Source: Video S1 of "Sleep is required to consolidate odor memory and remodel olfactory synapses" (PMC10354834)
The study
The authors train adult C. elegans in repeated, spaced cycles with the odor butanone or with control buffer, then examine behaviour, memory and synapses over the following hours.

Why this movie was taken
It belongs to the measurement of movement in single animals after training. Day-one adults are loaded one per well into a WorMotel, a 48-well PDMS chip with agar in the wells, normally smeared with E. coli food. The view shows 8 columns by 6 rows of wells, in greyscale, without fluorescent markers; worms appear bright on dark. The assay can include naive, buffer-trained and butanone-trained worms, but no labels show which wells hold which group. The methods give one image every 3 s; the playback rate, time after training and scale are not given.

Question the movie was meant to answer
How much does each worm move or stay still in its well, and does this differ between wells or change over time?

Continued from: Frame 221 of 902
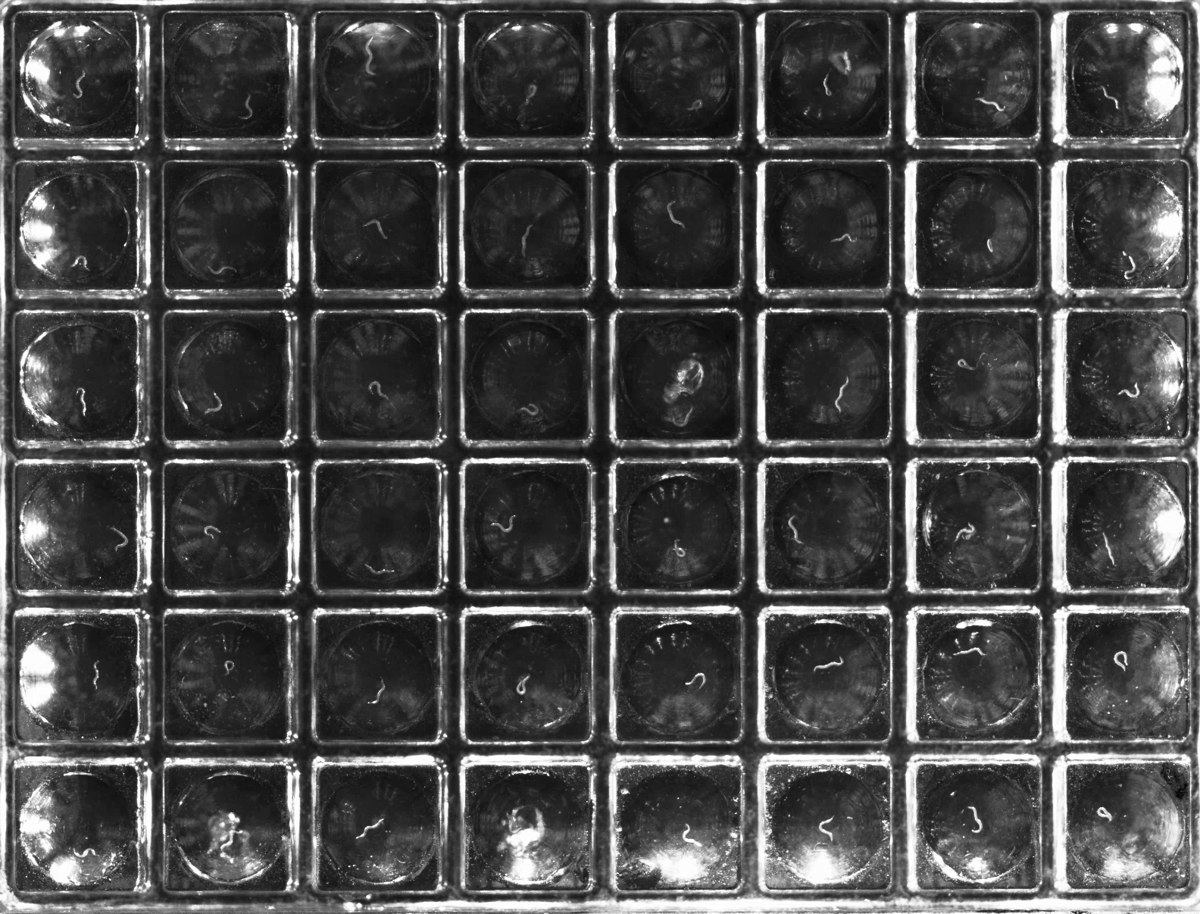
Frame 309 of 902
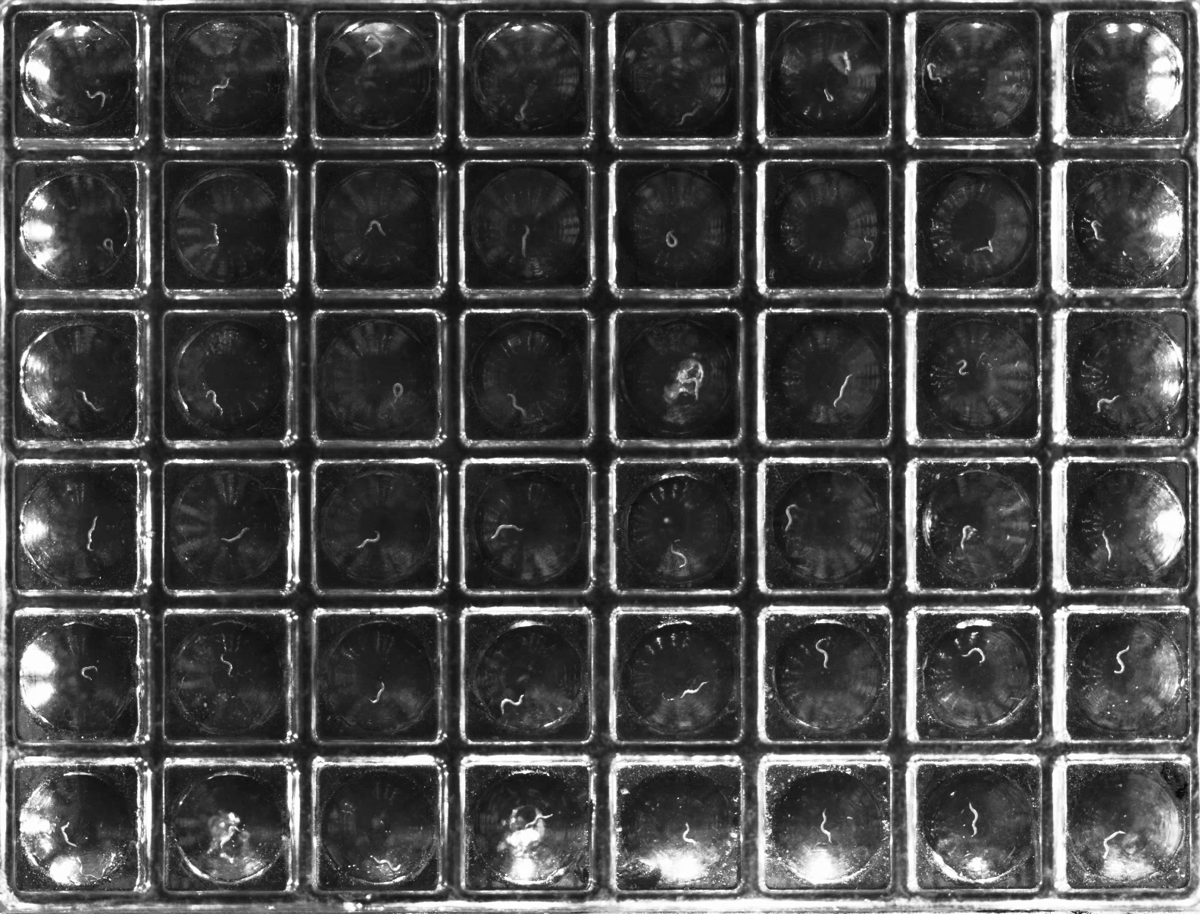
The sixth worm of the top row, the longest-standing sleep candidate, now re-bends repeatedly through the interval, shifting slightly before ending in a small loop. The third worm of that row also re-bends and ends in a hook. Both can drive body-wall muscle through deep bends, so paralysis is now very unlikely, and their long quiet was reversible, as sleep requires, though a long dwell would also fit.

Quiescence remains strongest in the fourth worm of the second row, which keeps nearly the same place and posture for about four minutes, if frames are 3 s apart. The third of the fifth row also stays put, mostly holding its posture but curling one end. The sixth of the third row keeps its place too, only straightening slightly.

Elsewhere, motor output continues without much travel: the eighth worm of the fifth row, previously roaming, and the seventh of the bottom row now re-bend in one area, probably dwelling. The sixth of the fourth row stays put, then hooks and shifts. Its seventh neighbour curls again at its bright spot, supporting an attraction there, while the seventh of the top row crosses its well.

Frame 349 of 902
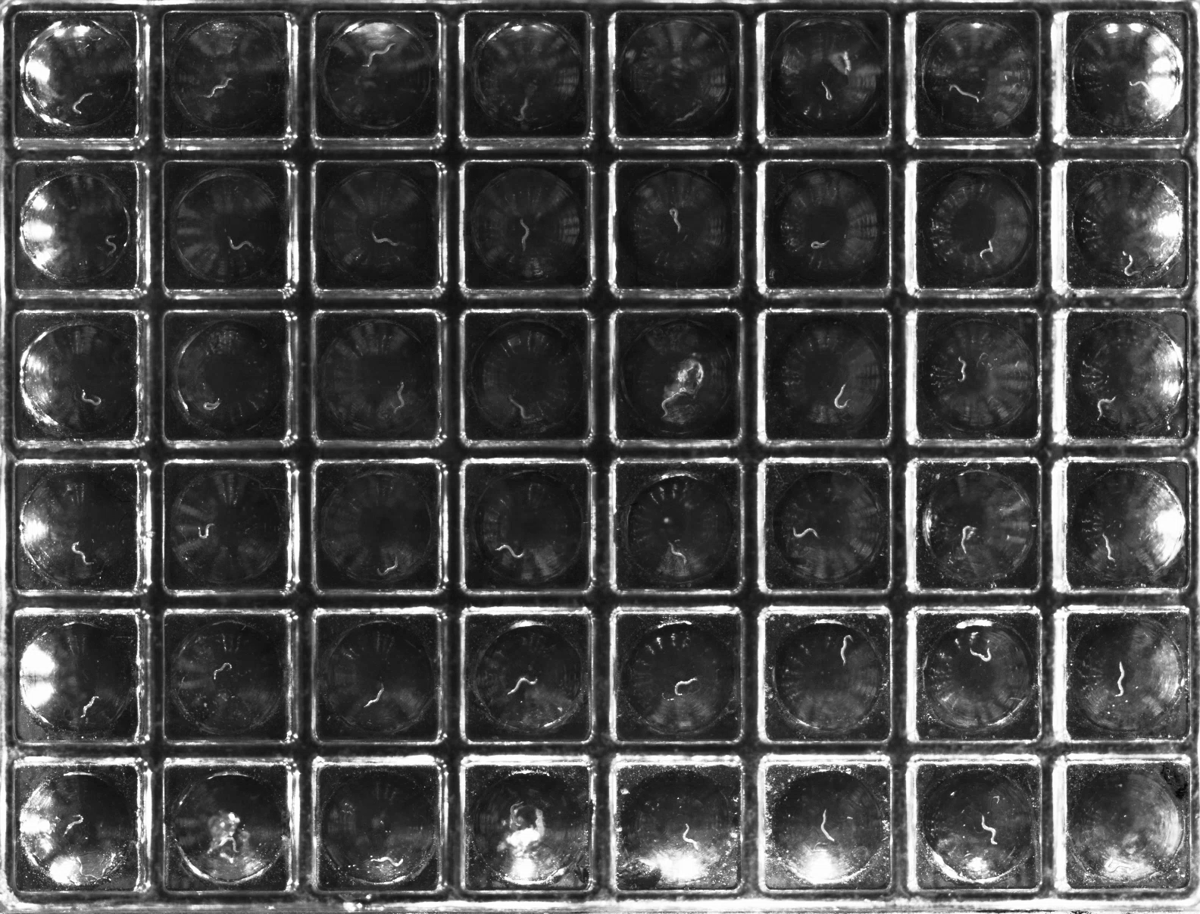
One strong quiescence candidate shows motor output without travel: the fourth worm of the second row re-bends where it lies, which weakens the case for unbroken sleep. Brief arousal and dwelling both fit. The third worm of the fifth row keeps its place with only slight straightening and is now the stronger candidate. The fifth worm of the fifth row holds a nearly straight posture, then hooks one end around almost in place, and the third of the third row opens its loop into a curve and then a shallow S.

The third worm of the top row extends out of its hook and edges inward, so its long quiet is giving way to movement. The sixth worm of the fifth row runs to the edge of its well, holds a loop there for about half a minute, if frames are 3 s apart, then opens and heads away. It reoriented at the boundary, but the loop outlasts an ordinary omega turn.

The seventh worm of the fourth row stays curled at its bright spot, consistent with local retention. The fifth and sixth worms of the bottom row change little over about two minutes and become new quiescence candidates.

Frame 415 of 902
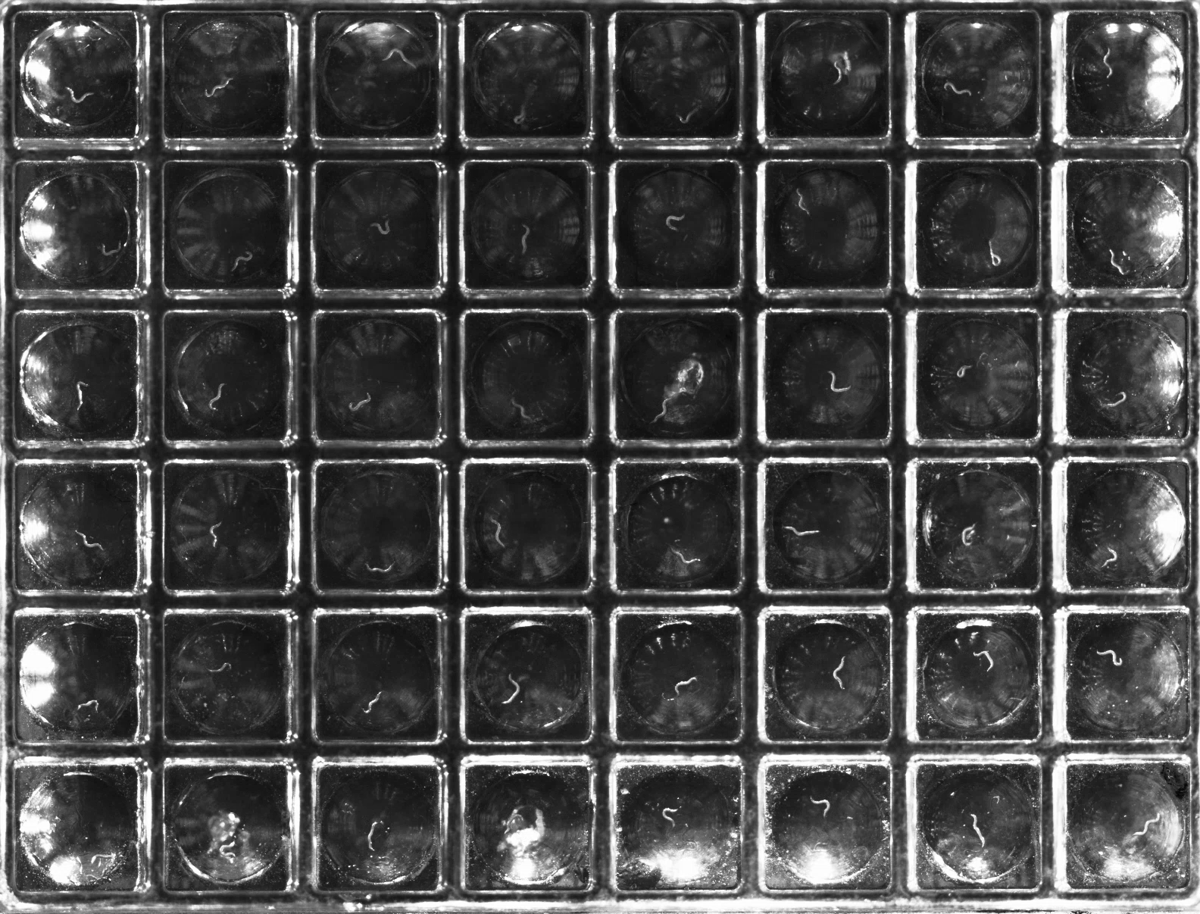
The sixth worm of the top row, the first sleep candidate, finally travels: it opens out of its loop and crawls to the bright patch beside its old resting place, lying partly on it by the end. Its motor circuit can drive locomotion, and if the patch is food, feeding may now hold it there.

Two newer candidates also lose that status. The sixth worm of the bottom row keeps its place with only slight re-bending until late, then crawls to a new position and hooks; its fifth neighbour also relocates. Their quiet was a reversible pause, with sleep only one explanation. The eighth worm of the fifth row goes from small bends in place to travel, probably from dwelling to roaming.

The sixth worm of the fifth row holds loops or hooks near the well edge for around half a minute at a time, then heads inward, slower than ordinary turning. The fourth worm of the fourth row roams nearly its whole well.

The sixth worm of the fourth row re-bends in place, then straightens and barely changes for the last minute or so, if frames are 3 s apart. The fourth of the third row is nearly fixed, and the third of the fifth still stays put. The seventh of the fourth row remains curled at its bright spot.

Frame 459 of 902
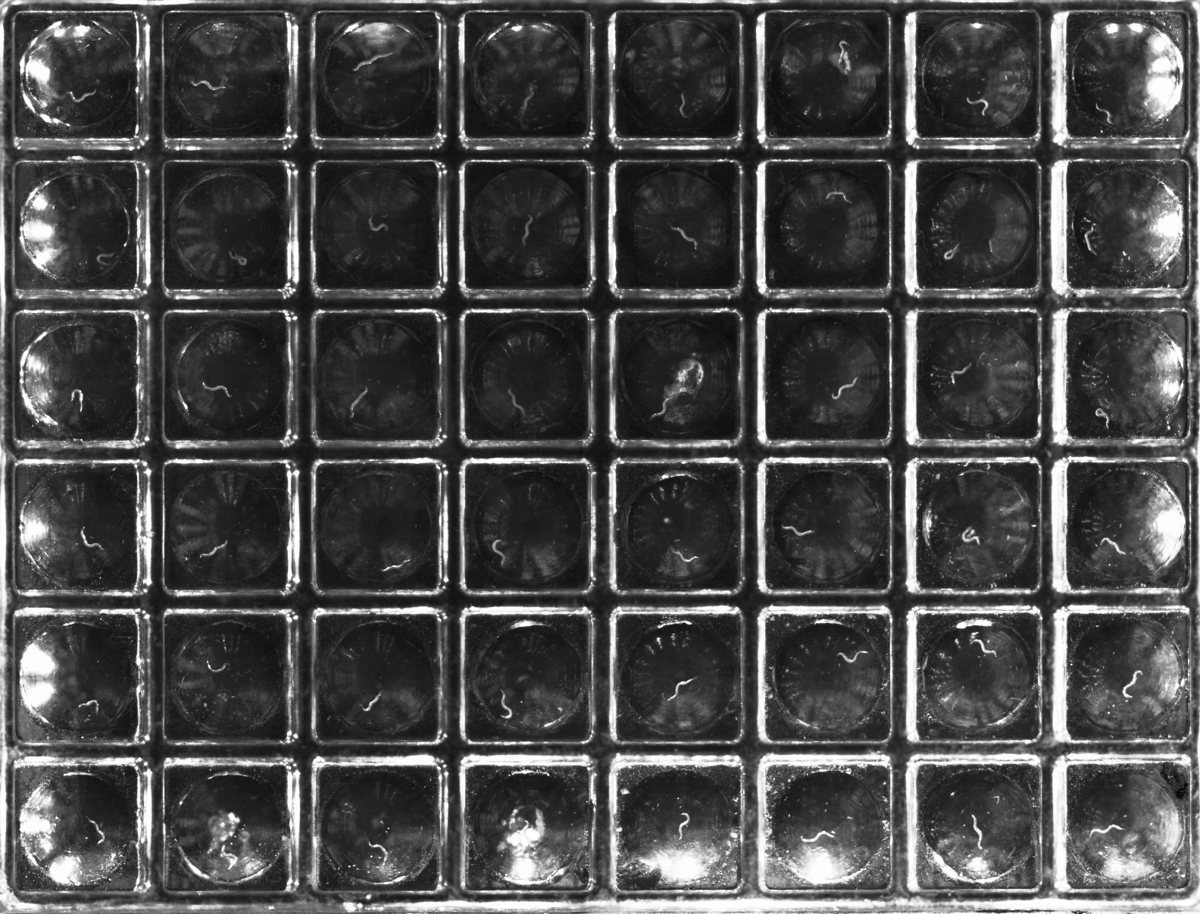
Sustained low motor output persists in a few worms while others cycle through runs and turns. The third worm of the fifth row still holds its place and posture, remaining the strongest sleep candidate. The sixth of the fourth row and seventh of the bottom row also stay put with only slight re-bending, which adds to the case for quiescence but does not exclude dwelling.

The seventh worm of the second row makes the clearest switch: it leaves the mark where it had stayed since the start and crawls about its well, while the mark remains behind. The sixth of the top row moves deeper along its bright patch, re-bending as it goes.

The fifth worm of the second row opens its hook into an S, then barely changes for the last minute or so, if frames are 3 s apart. It has settled like this before, so brief motor bouts seem to punctuate its rest.

The sixth worm of the fifth row holds a loop for over half a minute, longer than an ordinary omega turn, then opens and re-bends in a new spot, probably dwelling. The eighth of the fourth row curls twice between relocations, consistent with repeated turns. The sixth of the bottom row, earlier quiet, now roams. The seventh of the fourth row remains curled at its bright spot, loosening slightly at the end.

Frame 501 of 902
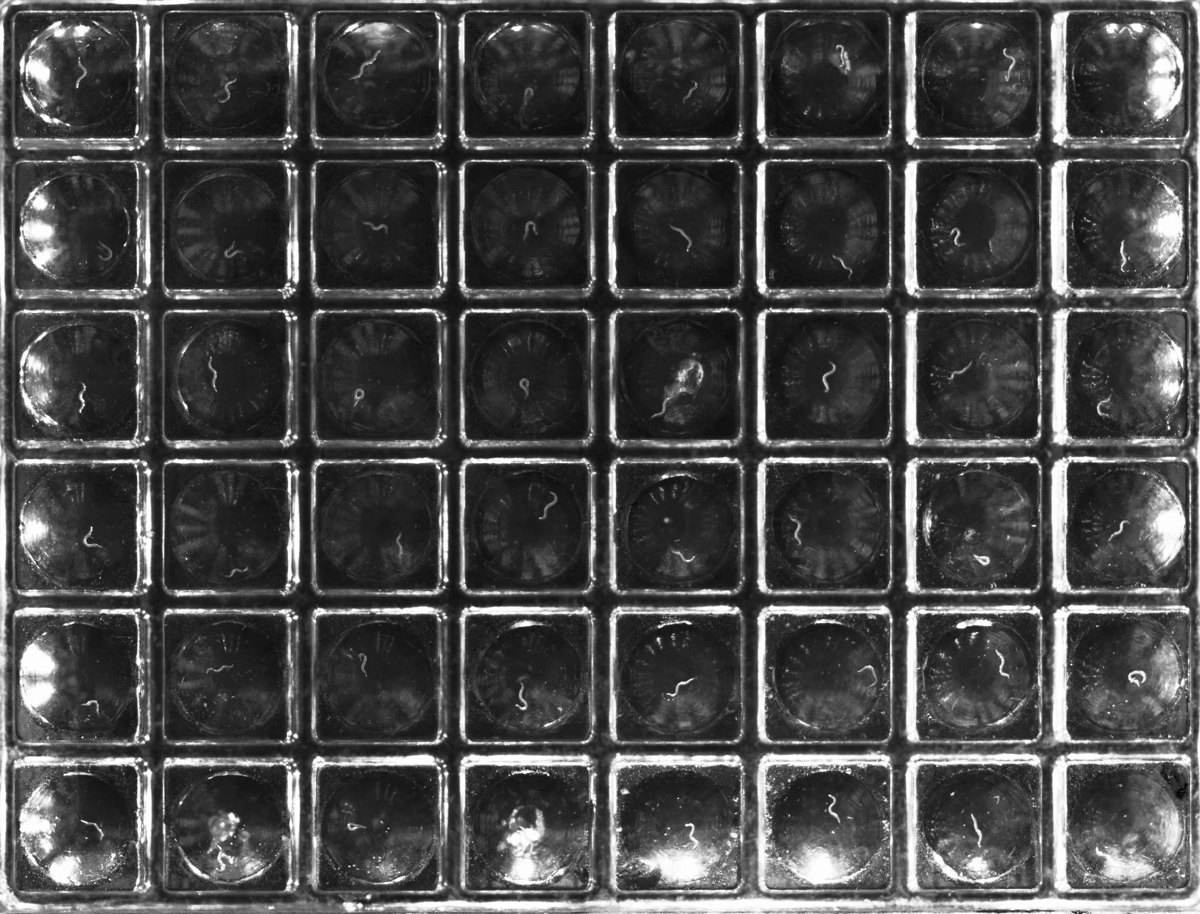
Long low motor output ends in several worms while others keep it, so rest and activity still alternate independently between wells. The third worm of the fifth row, my strongest sleep candidate, keeps its place through the first third of the interval, then curls and crawls up its well. Its motor circuit could still drive locomotion, so its quiet was reversible, as sleep requires, but a long dwell fits too. The fourth of the third row also ends its near-immobility by closing into a loop. The sixth of the fourth row re-bends and hooks locally, which looks more like dwelling than sleep.

The seventh worm of the fourth row finally leaves its bright spot: it tightens into a coil, opens and extends away, then loops beside the spot, probably turning. Retention there is therefore incomplete.

The fifth worms of the third, fourth and fifth rows hardly change for about two minutes, if frames are 3 s apart, as does the seventh of the bottom row. These are now the better quiescence candidates, while the fourth worm of the fourth row still roams widely.

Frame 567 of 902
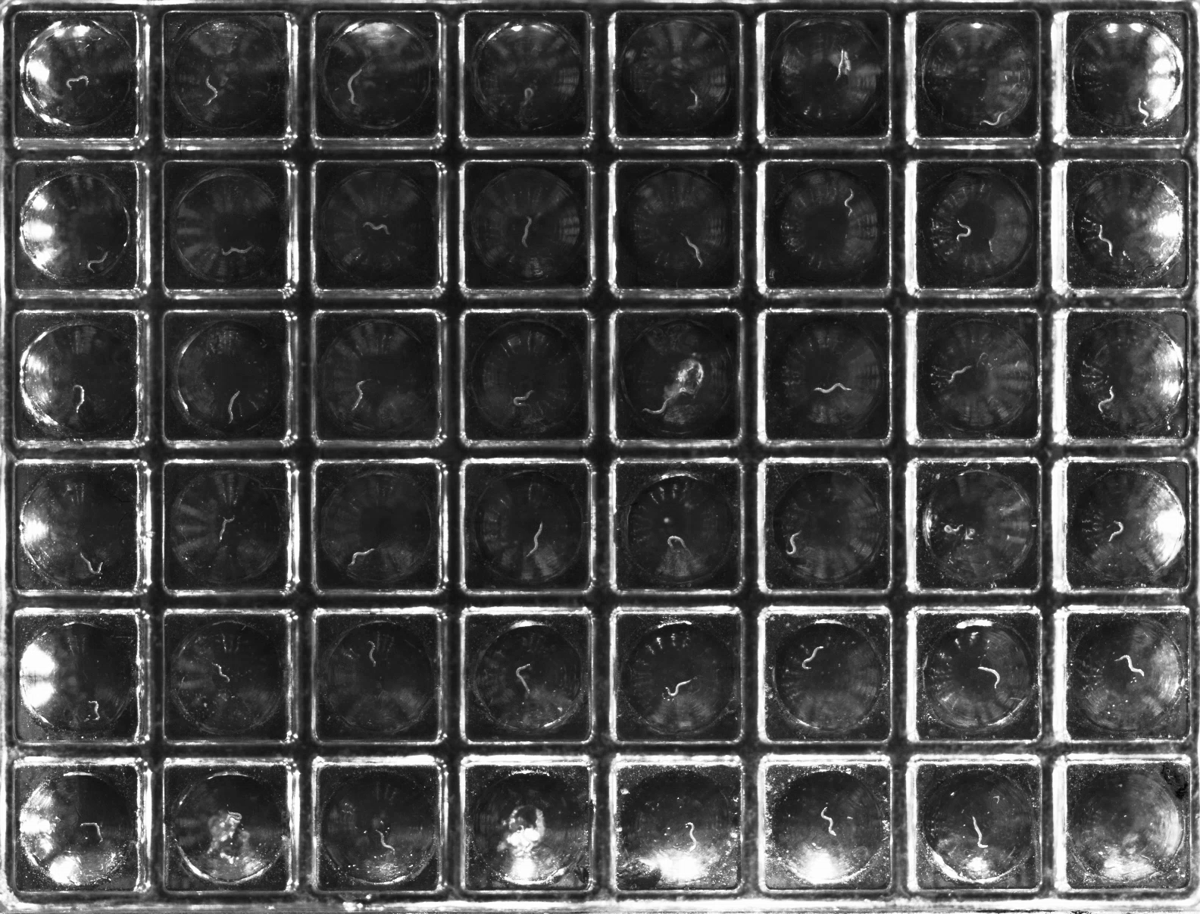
The sixth worm of the top row, which had threaded its way along its bright patch, settles lengthwise against it and then shows no detectable movement for over two minutes, if frames are 3 s apart. Its motor output has dropped again; sleep fits, but the glare of the patch could hide small movements.

The seventh worm of the second row keeps roaming through most of its well, then re-bends in one area. The opposite happens in the eighth worm of the fifth row, a repeated roamer: it opens its loop, then holds a shallow S almost in place for about two minutes, so rest or dwelling can follow travel quickly.

The sixth worm of the second row hooks near the well edge, then crosses to the far side, probably after reorienting. The seventh of the fourth row keeps returning to its bright spot between curls, which supports local searching or retention rather than departure.

The seventh worm of the bottom row remains nearly unchanged, strengthening its quiescence case. The third of the second row and fifth of the third also stay put with only small re-bending. The fifth of the fifth row holds still until late, then hooks one end, showing that its muscles still respond.

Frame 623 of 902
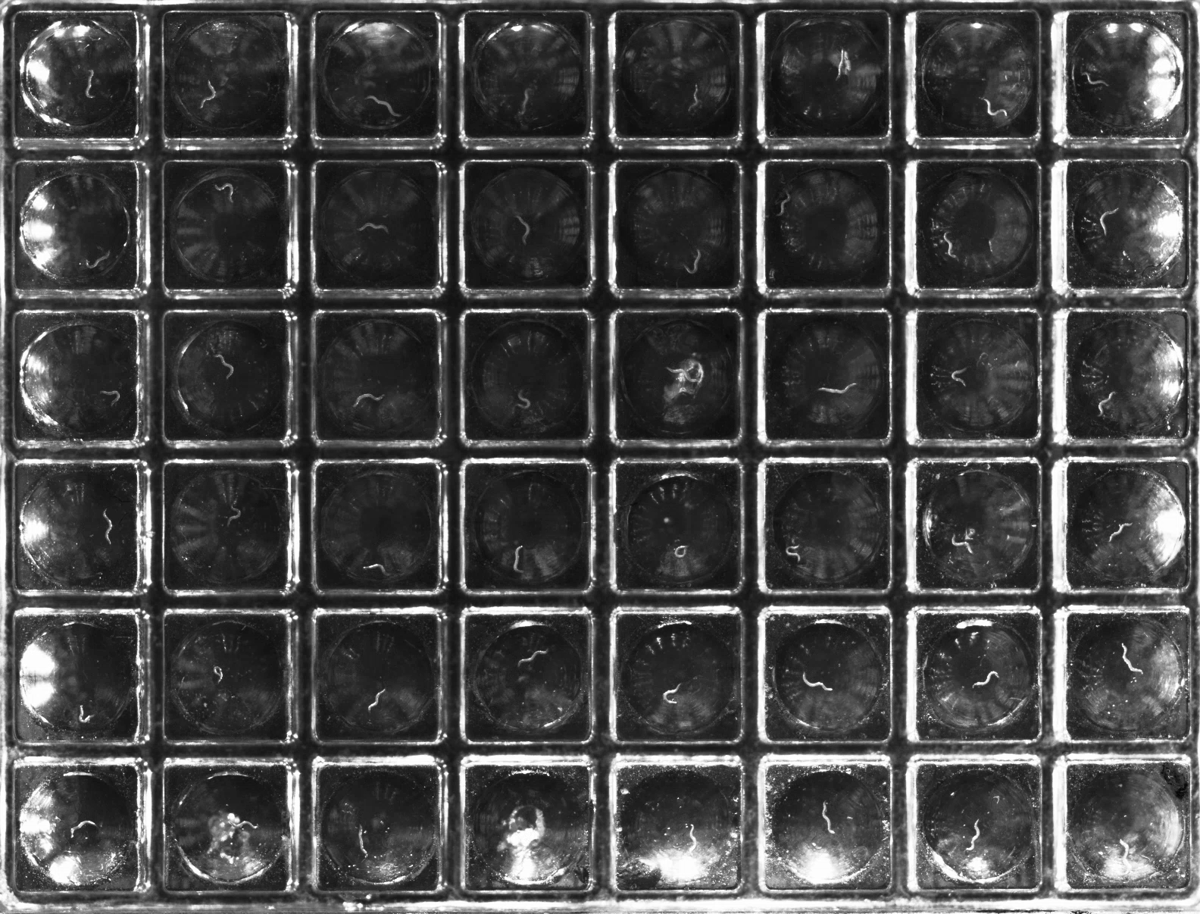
Local motor activity separates from travel again. The second worm of the fifth row bends in place, then closes into a tight coil held for nearly two minutes, if frames are 3 s apart. That outlasts an omega turn, so a curled rest or local behaviour is more likely, though brief openings could be missed. The second worm of the fourth row instead roams, curling and reopening between runs, while the seventh of the top row crosses its well and returns.

Several quiet states end late. The third worm of the fifth row re-bends near one edge before running across; the fourth of the second row holds its S, then hooks. The seventh of the bottom row, my quiescence candidate, finally re-bends without travelling. The seventh of the second row, which I read as roaming, stays nearly in place before relocating.

The fifth of the bottom row barely changes and remains a sleep candidate. The fifth of the third row moves into its bright patch, possibly food.

